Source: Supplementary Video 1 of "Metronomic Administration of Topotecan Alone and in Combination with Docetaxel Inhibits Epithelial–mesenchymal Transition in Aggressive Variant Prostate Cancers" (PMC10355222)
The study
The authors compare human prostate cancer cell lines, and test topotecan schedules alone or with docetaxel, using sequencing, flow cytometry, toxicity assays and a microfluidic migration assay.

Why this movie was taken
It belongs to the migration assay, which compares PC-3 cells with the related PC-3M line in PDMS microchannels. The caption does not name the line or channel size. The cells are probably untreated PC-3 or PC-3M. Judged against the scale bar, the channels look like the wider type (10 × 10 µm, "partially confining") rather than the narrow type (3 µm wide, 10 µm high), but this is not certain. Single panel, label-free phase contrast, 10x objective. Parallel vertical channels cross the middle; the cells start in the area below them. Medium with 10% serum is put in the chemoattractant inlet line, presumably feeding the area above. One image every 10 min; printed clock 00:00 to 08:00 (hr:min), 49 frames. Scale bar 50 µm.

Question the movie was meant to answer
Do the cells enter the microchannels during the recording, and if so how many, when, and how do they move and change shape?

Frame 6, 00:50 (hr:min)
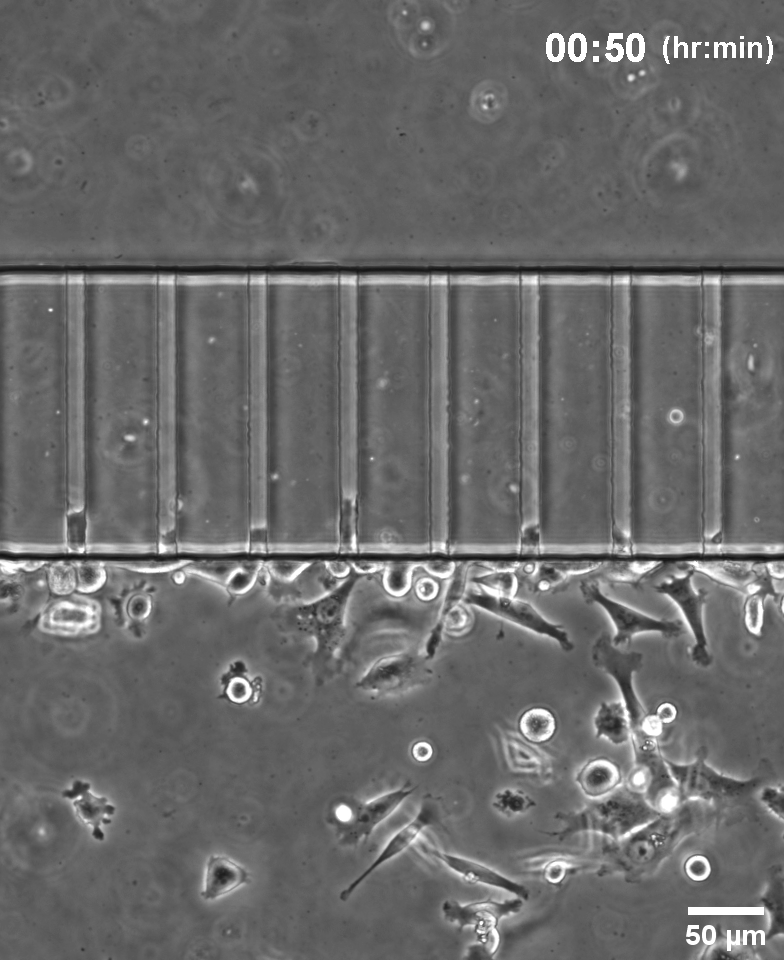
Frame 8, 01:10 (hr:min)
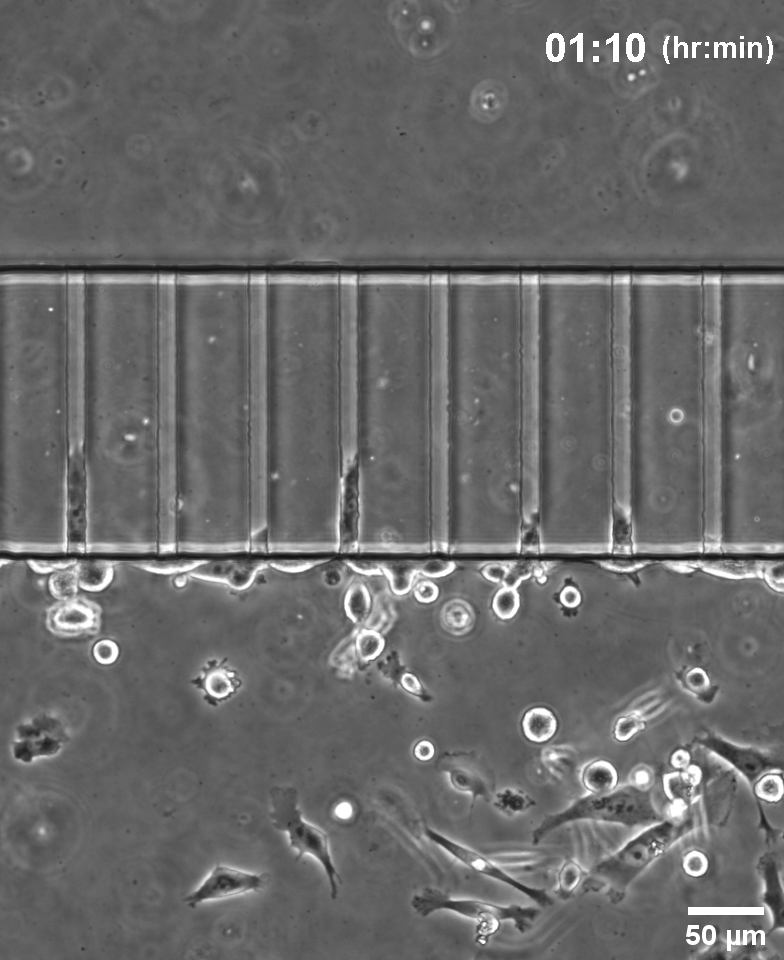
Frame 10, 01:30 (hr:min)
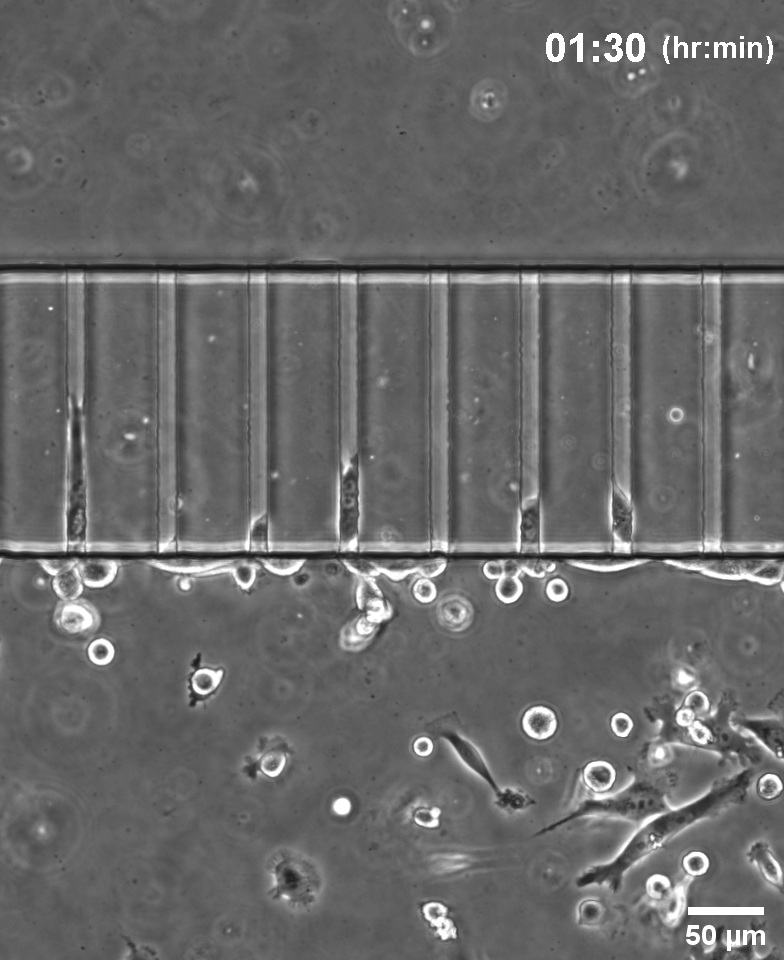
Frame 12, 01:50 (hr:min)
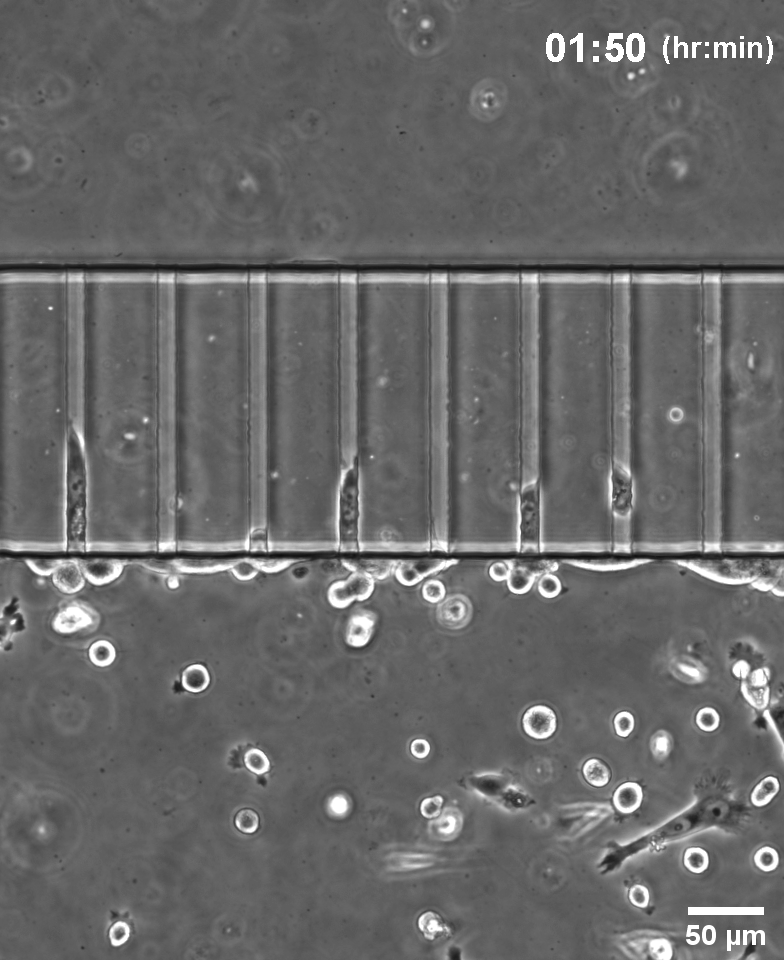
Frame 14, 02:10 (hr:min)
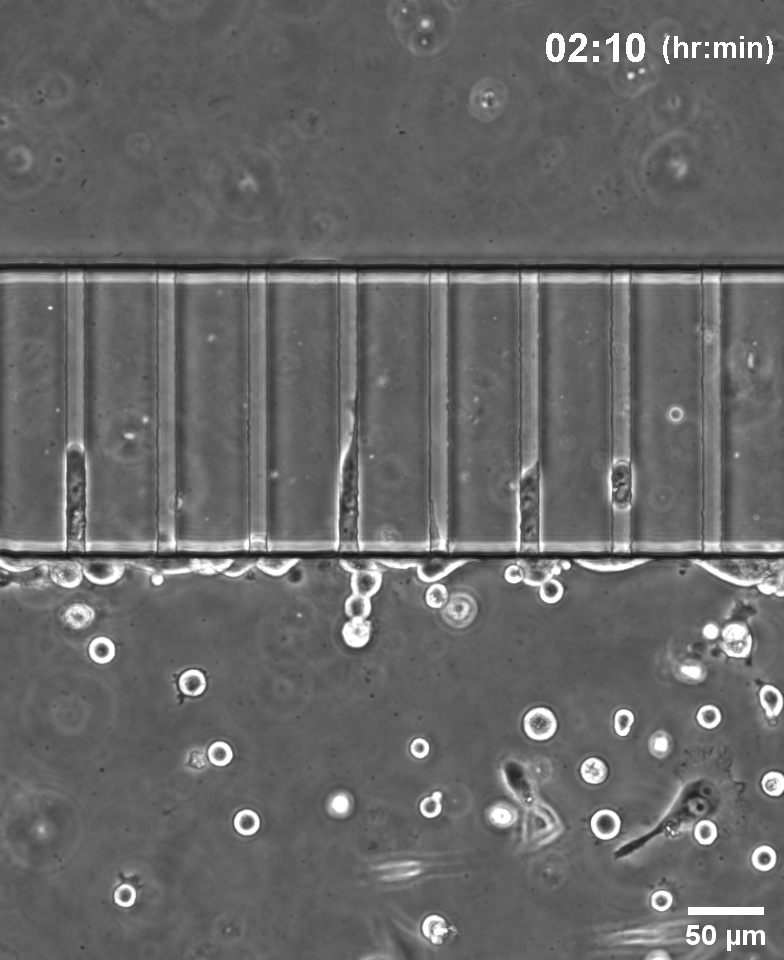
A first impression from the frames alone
Floor cells lose their spread shape together while confined neighbours stay elongated. Most floor cells are spread or spindle-shaped by 00:40–01:10, mostly round by 02:40, and only partly respread later. Over the same period, cells in the first, fourth and sixth channels stay long. Blurred streaks, probably cells on the roof, persist to about 02:10 and then also disappear, so the loss may not be limited to one surface. This may be an early adhesion-contraction phase, a temperature, pH or flow disturbance, or detachment with replacement by round cells. Channel walls may preserve polarity, or simply impose an elongated outline on cells in the same contractile state. Either way, floor shape and channel shape report different things.

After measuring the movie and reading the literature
Floor cells spread, round up, and partly respread
Freshly seeded prostate cancer cells on the open floor spread for about 40 to 60 minutes, are almost all round by about three hours and only partly regain spread area, while cells in the channels behave in mixed ways: some blunt their tips and others keep extending.

Two limits first. The movies hold no test of cause (no logs, serum-free control, inhibitor or adhesion label), and automatic tracking did not settle the fate of most spread cells: only 7 of 19 ending events link to a nearby round cell, 7 have no near successor and 5 leave at an edge.

The floor event itself is plain. Spread-cell area climbs to 30,013 µm² at 00:40, falls about twentyfold to 1,510 µm² at 02:50, then returns to about 45% of its peak. Focus, drift and duplicate frames do not explain it. At least three cells can be followed by eye drawing in, leaving spiky retraction remnants, and becoming bright spheres, and one of the tracker's losses is such a cell. Yet round objects gain more (21) than spread ones lose (11), so arrivals or split clusters also contribute and partial replacement stands.

The contrast with the channels is only partly right. Of four cells established by 01:30, two become stably blunt: channel 1 shortens from 95 to about 65 µm, and channel 7 changes from pointed to a 42-44 µm capsule. The other two lengthen: channel 6 from 31 to 63 µm, although intermittently blunt, and channel 4 in repeated protrusions. Channel 2 enters and climbs at the floor minimum, while channel 5's tip withdraws. A round floor cell of 16.4 µm diameter would fill about 23 µm of a 10 by 10 µm bore, large ones about 42 µm. So wall geometry can account for channel 7's length; the longer bodies may be bigger cells, two cells, or polarised ones. "Confined neighbours stay elongated" therefore mixes imposed outline with real extension, and neither shared contraction nor protected polarity fits all of them.

Across movies, the early rise and fall is seen in 4 of 4, but recovery in only 2 of 4, both wide-channel, with minima 80 min apart; the narrow-channel movies mostly decline. Slow x drift is shared, but y steps and one background trace are not, so a common run is possible and unproved. Cells were imaged soon after a 10 min adhesion step and addition of serum. I favour an early post-seeding transient, about 55%, trigger unknown.

The paper scores entry only; its text passages, Fig. 5E and Supplementary Methods do not report this. Growth factor-driven spreading then retraction is known over minutes in MCF10A (PMC4432390), and channel alignment in glioma (PMC7136340). What remains is a new instance of familiar behaviour, useful mainly as a caution when reading shape or entry early in this assay.

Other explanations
Triggers (can combine with the best explanation):
1. Environmental settling (temperature, pH, flow), about 40%. For: rise-fall in 4 of 4 movies; slow x drift r 0.97-0.99 across movies, frame-to-frame x steps r 0.24-0.57, suggesting a shared run or same warm-up. Against: area minima differ (02:50; 04:10; other3 only a local dip near 03:00; other4 no dip), frame-to-frame y steps r -0.14 to 0.22, and other4's background steps correlate negatively (-0.30 to -0.41).
2. Serum-driven spread then contraction, about 30%. For: 10% FBS added at the start; EGF causes area gain then loss in MCF10A. Against: that reverses within minutes, here an hour; no serum-free movie.
Rivals to in-place rounding or shared state:
3. Departure of spread cells and replacement by round ones as the main cause, about 25%. For: 12 of 19 ending events lack a near round successor or leave at an edge; round gain (21) exceeds spread loss (11). Against: 3 cells seen rounding by eye, at least one linker loss is really a rounding, and object number does not fall.
4. Channel cells truly keep polarity or adhesion, about 30% for a subset. For: Ch2, Ch4, Ch6. Against: Ch1, Ch7, and withdrawal of Ch5's tip.
5. Mitotic rounding, under 3%: almost all cells, lasting hours, no matching division wave seen (not counted).
6. Focus, drift or segmentation artefact, under 3%: visible by eye with sharp channel edges.

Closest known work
Nearest opened: PMC4432390 (passages). MCF10A cells given EGF gain area, peak and retract, with retraction myosin-driven. Same: transient gain then loss of area. Differs: minutes, lamellipodia of attached cells, no channels. What is left as new is only the instance: PC-3/PC-3M floor cells in this chip over hours, beside mixed channel shapes.
PMC7136340 (opened, passages): glioma cells in channels elongate along the axis with long leading and smaller trailing protrusions. Same: channel-aligned shape. Differs: no floor rounding event.
Not opened, abstracts only: PMC8423822 (melanoma in channels shows mesenchymal and amoeboid features); PMC6369430 (onset of spreading after plating); PMC4872764 (cells stay elongated in mitosis in 3D but round on 2D). A title in a check's references, 'Actin-cytoskeleton dynamics in non-monotonic cell spreading' (PMC2634985), is an unread lead.

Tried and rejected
Drift, focus loss and repeated frames. Bulk wash-out without replacement (object number); replacement itself remains possible. Proof that all movies are one run failed (y steps and other4's background disagree). A numerical taper score was too insensitive (mostly 1-3 µm even for visibly tapered fronts), so blunting rests on viewing frames, unblinded. Automatic fate linking is too crude to give a fraction rounded. Cell line per movie not identified. Literature searches for stage-top disturbance gave nothing on point.

